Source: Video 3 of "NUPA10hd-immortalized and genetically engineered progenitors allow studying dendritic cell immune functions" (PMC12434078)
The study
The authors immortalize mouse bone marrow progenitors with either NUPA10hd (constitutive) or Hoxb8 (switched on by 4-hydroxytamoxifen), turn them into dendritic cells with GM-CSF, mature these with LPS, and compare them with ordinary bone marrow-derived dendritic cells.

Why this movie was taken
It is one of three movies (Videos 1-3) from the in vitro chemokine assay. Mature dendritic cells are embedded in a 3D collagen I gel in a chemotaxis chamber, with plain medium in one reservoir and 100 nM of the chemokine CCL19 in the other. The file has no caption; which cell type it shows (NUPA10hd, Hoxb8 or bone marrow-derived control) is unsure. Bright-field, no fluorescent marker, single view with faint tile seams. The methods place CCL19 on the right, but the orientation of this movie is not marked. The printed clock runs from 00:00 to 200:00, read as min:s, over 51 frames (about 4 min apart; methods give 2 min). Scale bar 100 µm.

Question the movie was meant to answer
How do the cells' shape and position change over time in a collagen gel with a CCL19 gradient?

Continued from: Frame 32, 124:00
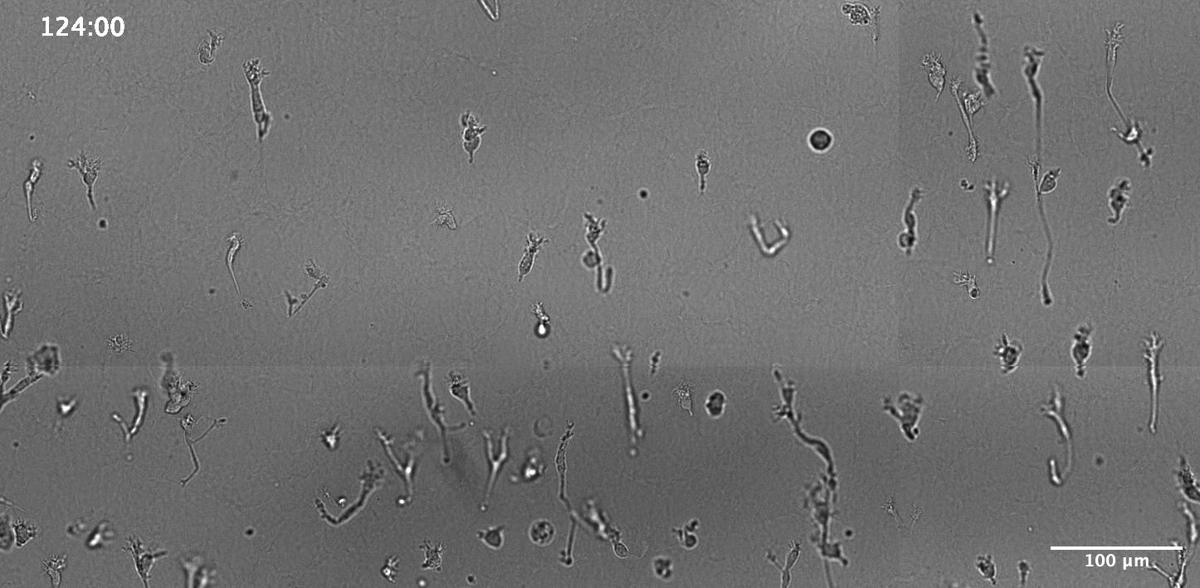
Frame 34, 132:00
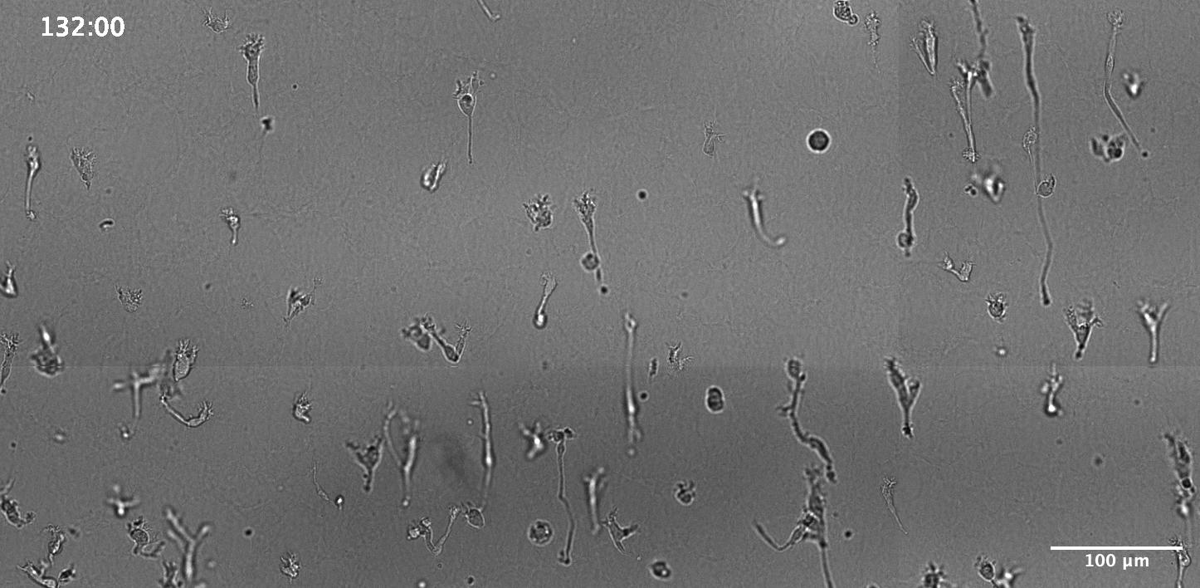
The dendritic cells keep climbing toward the upper edge, and one shows how release can start a new search. The slender far-right cell pulls its rear in by about 45 µm within 4 min, then slows and splits its front into a V. Loss of tension along the cell may let competing actin fronts reopen, but a neighbouring compact cell also opens several prongs without a comparable recoil, so release is probably not required.

Elsewhere, branch choice comes first. A forked lower-centre cell extends its left arm about 30 µm and loses the right on a fixed base, whereas the U-shaped mid-field cell advances its left arm and keeps the other as a curved tail.

A cell near the top moves its body forward from a held rear, drawing out a thin tether. A compact cell at the right instead covers about 35 µm steadily. It passes over the bright dot that the right forked cell left behind earlier; the dot is neither moved nor visibly taken up, so it is probably fixed in the gel. The longest cell now reaches roughly 220 µm, its rear still anchored.

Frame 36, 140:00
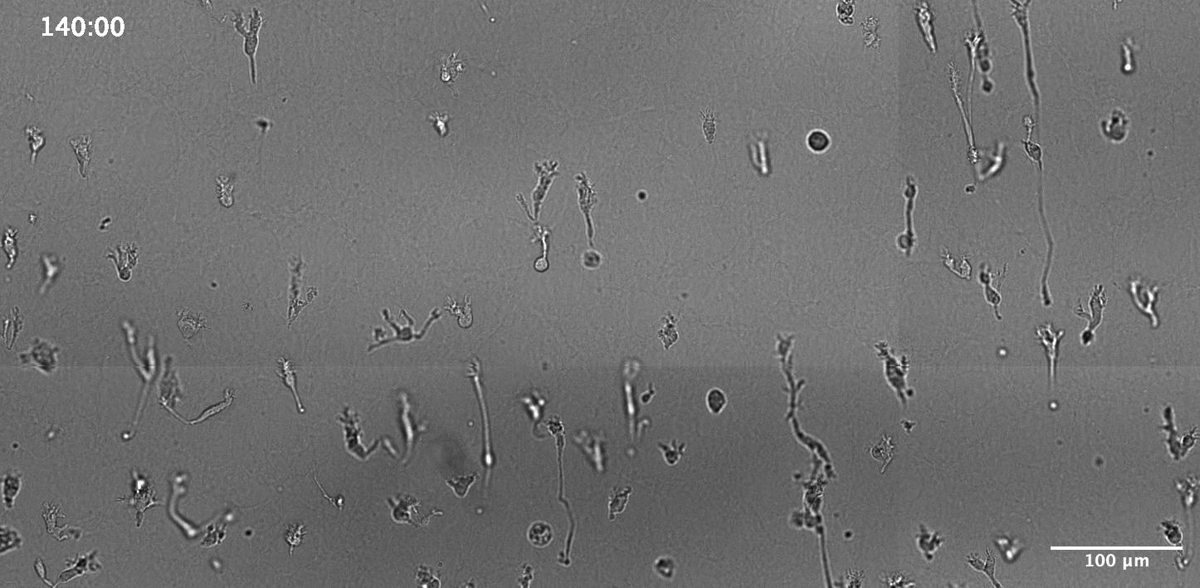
The dendritic cells keep climbing toward the upper edge, and one gives more direct evidence that rears are loaded before release. In the upper centre, a cell with a hooked tail first straightens it as the front advances, then pulls it in by about 55 µm in the next 4 min, as expected of a process under tension, probably from myosin II. The tethered cell near the top also holds its rear, then recoils late. The slender cell at the far upper right needs no such delay: its rear jumps roughly 80 µm in the first 4 min, leaving a dot.

At the left, a T-shaped cell becomes a Y on a fixed base. Both arms now point up the shared direction, the left tip having gained about 45 µm, so steering probably acts on each actin front separately.

Not all fronts gain: a long lower-centre cell draws its front back about 35 µm toward a fixed rear, though it is out of focus and may be tilting. The longest cell reaches the upper edge, rear still held.

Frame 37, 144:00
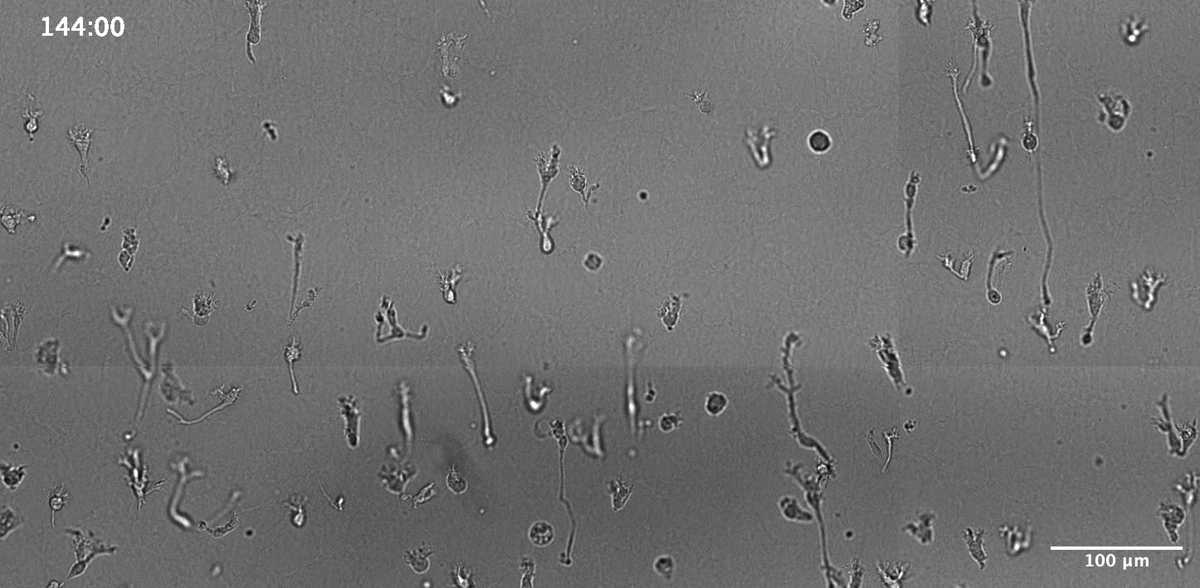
The dendritic cells keep climbing toward the upper edge, and the Y-shaped cell at the left shows that actin fronts can keep multiplying before one wins. Both arms gain roughly 12–15 µm (about 3 µm/min) and each tip opens into its own small fork, while the branch point and rear stay fixed. This supports independent steering of each front and suggests the anchored rear does not force an early choice; each tip is probably testing neighbouring pores. The bent cell beside it draws its body into a many-pronged front, leaving a thinner tail nearly in place.

Other cells discharge stored tension. A forked cell on the right pulls in its tail by about 40 µm with little front gain, and an upper-centre cell withdraws its tail by about 30 µm, leaving a stationary round neighbour behind. Both recoils fit myosin II contraction. The longest cell's rear remains held, its front now beyond the field.

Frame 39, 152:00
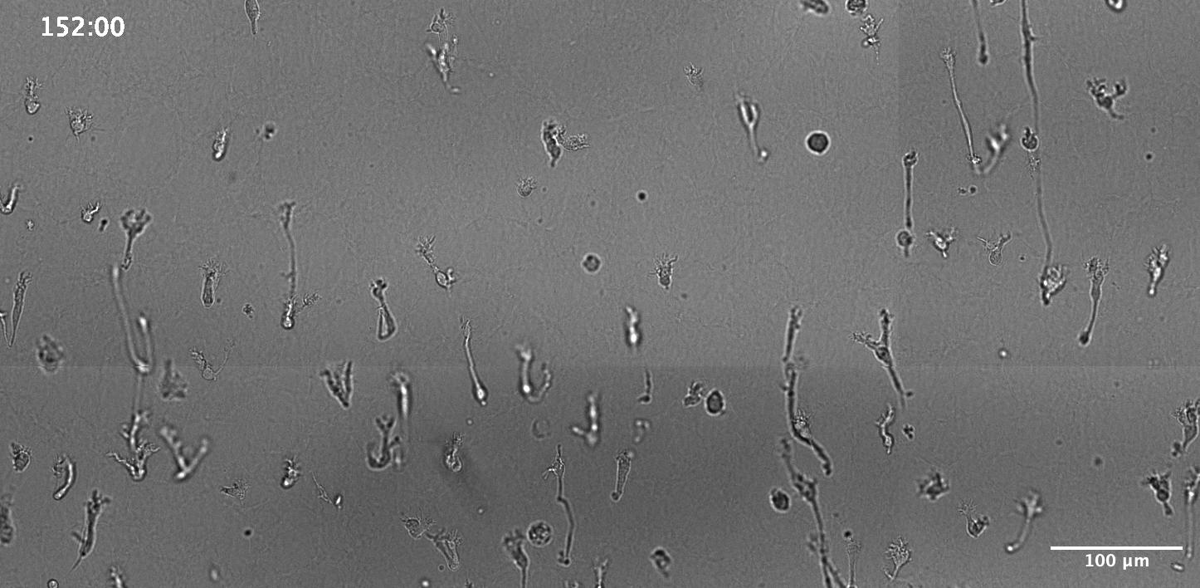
The dendritic cells keep climbing toward the upper edge, and the Y-shaped cell at the left now favours one actin front. Its left tip gains about 30 µm, close to 4 µm/min, while the right bends toward its sibling, then straightens with no net gain. Both tip forks are gone and the branch point has barely moved. The arms probably compete for a limited supply of cytoplasm and actin regulators, though local collagen could also block the right one. The many-pronged cell below extends to the faint stem, perhaps following the same channel.

Release again resets the search: the bent neighbour recoils its tail by about 45 µm within 4 min, then opens two arms on a nearly fixed body. An upper-centre cell loads before releasing, its rear moving about 10 µm, then about 30 µm, until it ends compact. A rounder cell that had climbed end to end against that tail goes on steadily at about 5 µm/min and separates, so the pair probably shared a channel briefly. On the right, a thick cell stretches and forks from a held rear.

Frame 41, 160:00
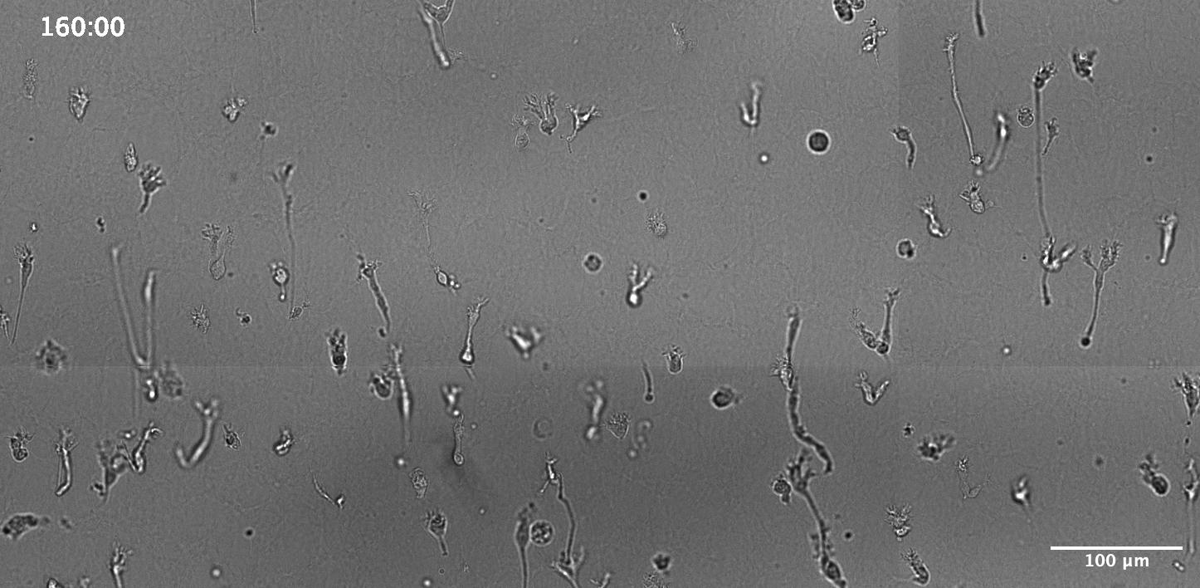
The dendritic cells keep climbing toward the upper edge, and the Y-shaped cell at the left shows that an early lead between actin fronts can be reversed. Its left tip gains about 15 µm and then stalls, while the right gains roughly 35 µm on the same fixed branch point. The earlier reading that the left front was winning was therefore premature. A temporary pore block or a shifting share of cytoplasm could explain the switch. The V-shaped cell below decides faster: both arms lengthen for 4 min, then the left shrinks to a stub as the right advances.

The branched cell above them separates loading from release. Its front gains a steady 17 µm or so per 4 min, while its tail first holds and thins, then recoils about 45 µm, probably by myosin II. A forked cell on the right also releases late, but keeps both arms. The longest cell's front is back inside the field: it has withdrawn, or an overlapping cell has left.

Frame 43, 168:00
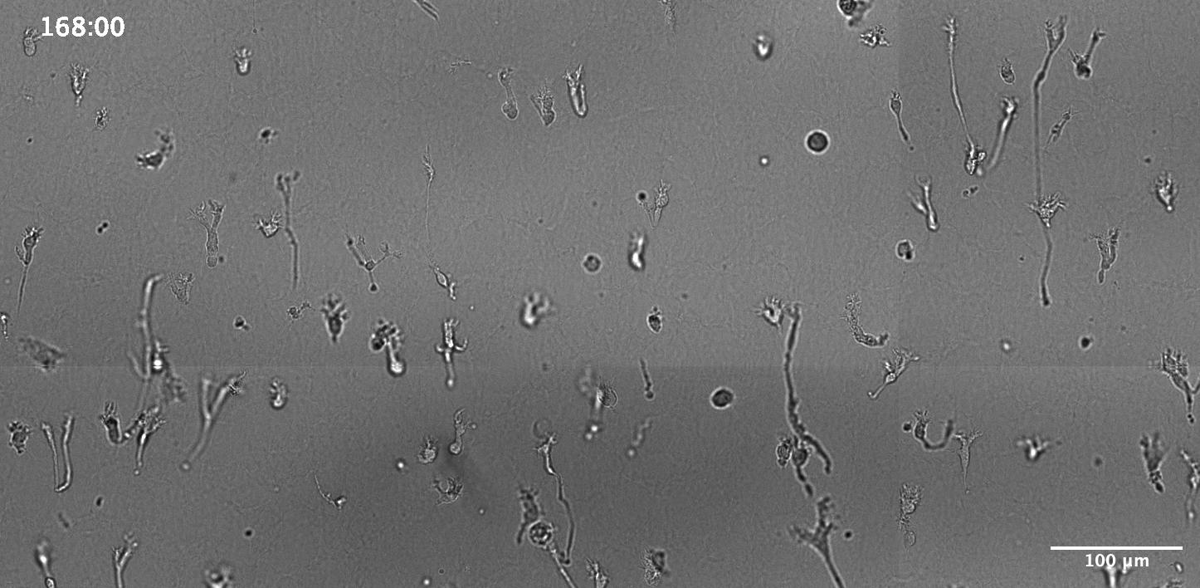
The dendritic cells keep climbing toward the upper edge, and the Y-shaped cell at the left finally gives up one of its two actin fronts. Its left arm shortens by about 12 µm in the first 4 min, then by nearly 65 µm in the next 4, leaving a stub. The right arm persists and bends at its tip with little net gain. Losing arms can therefore collapse like rears, probably through myosin II contraction once their actin fronts stall, and choice need not coincide with faster advance.

Its V-shaped neighbour below is still undecided: both arms lengthen from a fixed rear. The branched cell between centre and left recoils its tail by about 33 µm within 4 min, then opens two divergent arms on a held rear, so release again precedes a new search.

The forked cell on the right pulls in its tail late but keeps both arms, its dark rear knob staying behind, probably shed. The longest cell's front gains about 40 µm, so any earlier withdrawal was temporary.

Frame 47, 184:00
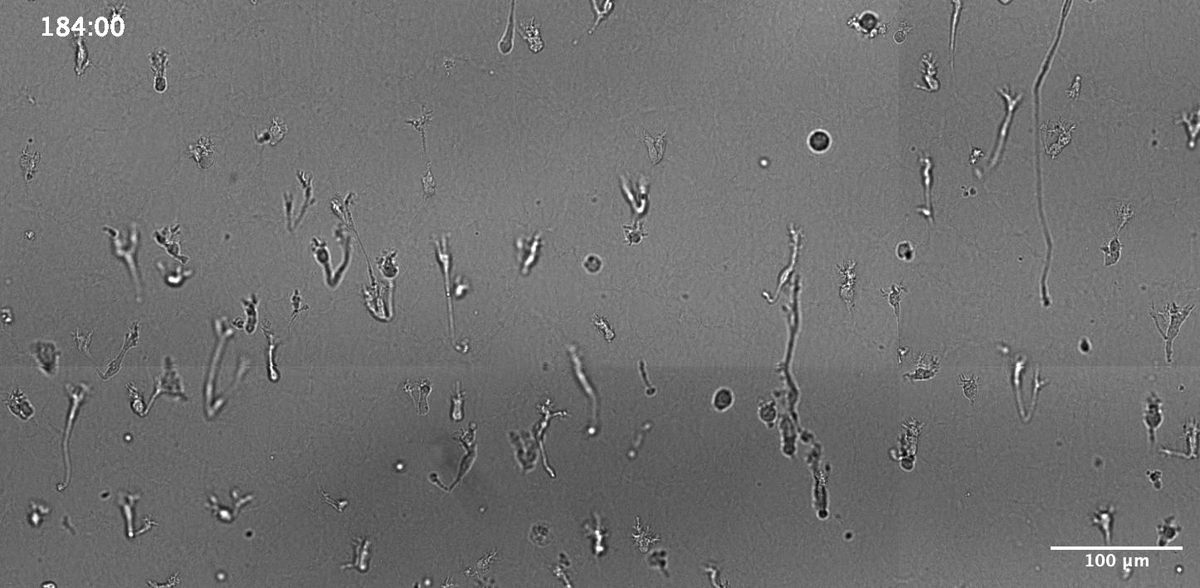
The dendritic cells keep climbing toward the upper edge, and the former Y-shaped cell at the left shows release restarting the search. Its remaining arm draws back slightly, then its rear recoils by roughly 50 µm in the 4 min to 176:00, probably by myosin II contraction. The now compact cell opens two new arms, whose tips gain about 40 µm by 184:00.

A slender cell to its right shows that a leading actin front can lose to one that starts behind it. Its rear recoils about 25 µm within 4 min, then a side branch opens near the new base and gains roughly 15 µm per 4 min, while the older front stalls and withdraws about 15 µm. A compact neighbour passes it, covering about 70 µm.

A forked cell farther right chooses first. Its body moves up the left arm, the right arm thins to a thread and collapses, and the rear stays fixed for all 16 min on a lengthening tether. In the V-shaped cell at the left, the left arm gains about 45 µm as the right slows and fades, though defocus may contribute.

The longest cell's front leaves the field, its rear still held. Right of centre, several cells line up end to end, perhaps sharing a channel.

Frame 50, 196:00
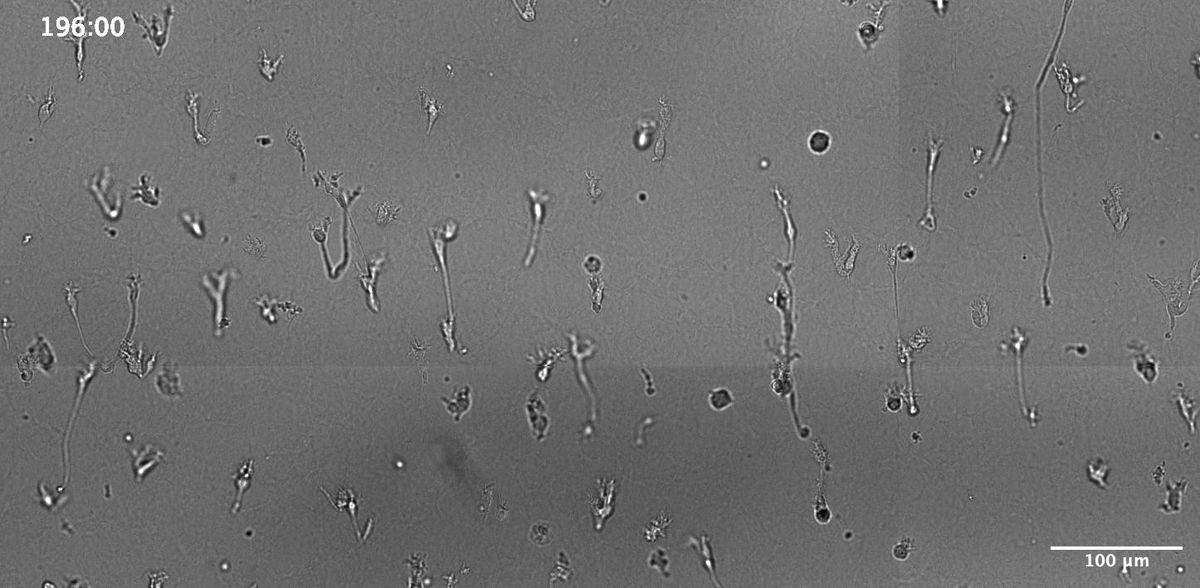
The dendritic cells keep climbing toward the upper edge, and the V-shaped cell at the left completes a cycle of choice, release and new search. Its right arm is gone within 4 min while its rear holds, confirming that this arm lost rather than merely left focus. The rear then moves up about 37 µm and 24 µm in successive intervals, probably by myosin II contraction, and the shortened cell opens a new fork.

Losing arms need not collapse suddenly. In the V-shaped cell at the right, the right arm shrinks gradually from about 30 µm to a stub over 12 min as the left gains some 20 µm on a fixed base. This pace, 2–3 µm/min, resembles front advance more than rear recoil, so gradual actin disassembly may contribute.

A slender neighbour extends about 30 µm from a held rear, and another cell stretches up to that anchor, perhaps sharing its channel. The longest cell's rear remains unmoved.

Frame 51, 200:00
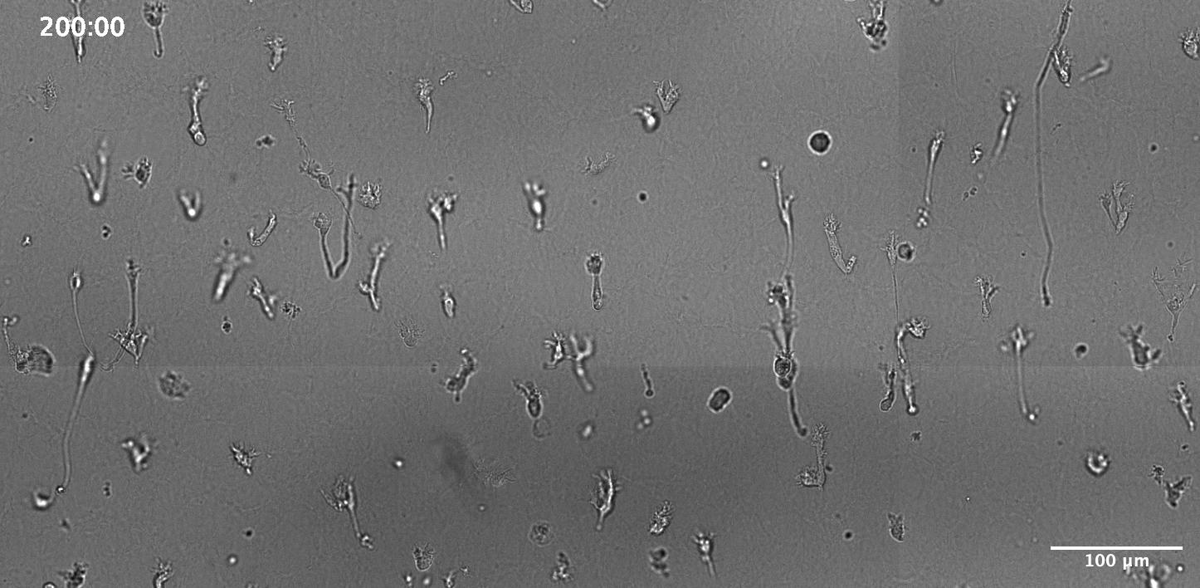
The dendritic cells end the movie still climbing toward the upper edge, with release and branch choice running out of step. Several rears recoil within these 4 min. The long cell left of centre pulls its tail in by over 50 µm and separates from the cell beneath it; its neighbour recoils about 28 µm with little front gain. A mid-field cell withdraws about 25 µm from beside a dot that stays put. The slender cell at the right leaves a cluster of small beads below its shortened tail, probably membrane shed under myosin II tension.

Two U-shaped cells, at upper left and right of centre, lose their right arms as the left gains roughly 10–14 µm.

The longest cell's rear, pulled forward early in the movie, has hardly moved since about 40:00, while round cells stay in place. Across 200 min, shape therefore cycles through stretching, branching and recoil while direction persists. In other work, blocking myosin II slows mature dendritic cells in collagen without spoiling their orientation to CCL21, so steering and rear contraction are separable (PMC6474329). This fits CCL19-guided migration, but the unmarked gradient and lack of a no-gradient control leave that inference unproven.

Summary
The mature dendritic cells move through collagen as a loosely coupled front and rear. Branched fronts, probably actin-driven, probe the gel and mostly gain about 3–4 µm/min; net body movement is slower, nearer 2 µm/min. Many rears stay held, then recoil 25–80 µm within 4 min, probably under myosin II tension.

At 00:00 polarized, compact and round cells coexist. By 28:00 most moving cells are heading for the upper edge, and this bias lasts to 200:00 as others enter from below and the once sparse upper half fills roughly fivefold. Shape cycles throughout. Rear release dominates around 84:00. From 116:00 release and branch choice separate: either can come first, and a released cell often forks again. Leads between fronts can reverse, as in the left Y-shaped cell (152:00–168:00) and a slender cell beside it (168:00–184:00). Compact cells also travel steadily, so elongation is not required. Some smooth round cells stay in place throughout, which argues against drift. How CCL19 and CCR7 act here is inferred from other work.

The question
The movie answers this partly. Shape change is clear: cells stretch, fork, lose arms, recoil and compact, out of step with one another (84:00, 124:00, 152:00, 200:00). Position change is also clear: most motile cells move toward the upper edge from 28:00 onward, with almost no net sideways bias, while the round cell in the upper right-centre barely moves from 00:00 to 200:00. This fits chemotaxis toward CCL19; in comparable gels, mature dendritic cells outside a CCL21 gradient move randomly (PMC6474329). The gradient is unmarked and the methods place CCL19 on the right. The paper's other two movies of this assay show the same upward bias, so all three views may be rotated, but none is marked as a no-gradient control. The cell type is unsure, so cell lines cannot be compared. Speeds depend on the printed clock; the methods' 2 min interval would roughly double them.

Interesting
1. The longest cell pulls its rear forward early, then keeps it fixed from about 40:00 to 200:00 while its front extends past 220 µm. Its release machinery may fail, or its tail may be trapped; in other work, dendritic cells lacking the RhoA activator Lfc resolve adhesions poorly and become entangled (PMC7265309). The anchorage is clear; the exact length is less so, because other cells overlap it. Label myosin light chain and collagen, then cut the tail with a laser: recoil would show stored tension.

2. Released rears often leave stationary dots (68:00, 108:00, 124:00, 140:00) or beads (200:00). These may be torn membrane, migrasome-like vesicles or debris. I am fairly sure that some were shed, but not of what they are. At 124:00–132:00 one cell passes over such a dot without moving it. Use a membrane dye with tetraspanin-4 imaging, and test whether later cells pick them up.

3. Cells line up end to end right of centre at 124:00, 152:00 and 200:00. Followers may reuse a channel or follow a leader's signal; chance overlap in depth is possible, so confidence is moderate. Image collagen by 3D reflection microscopy and compare follower paths with randomized tracks, with and without CCR7.

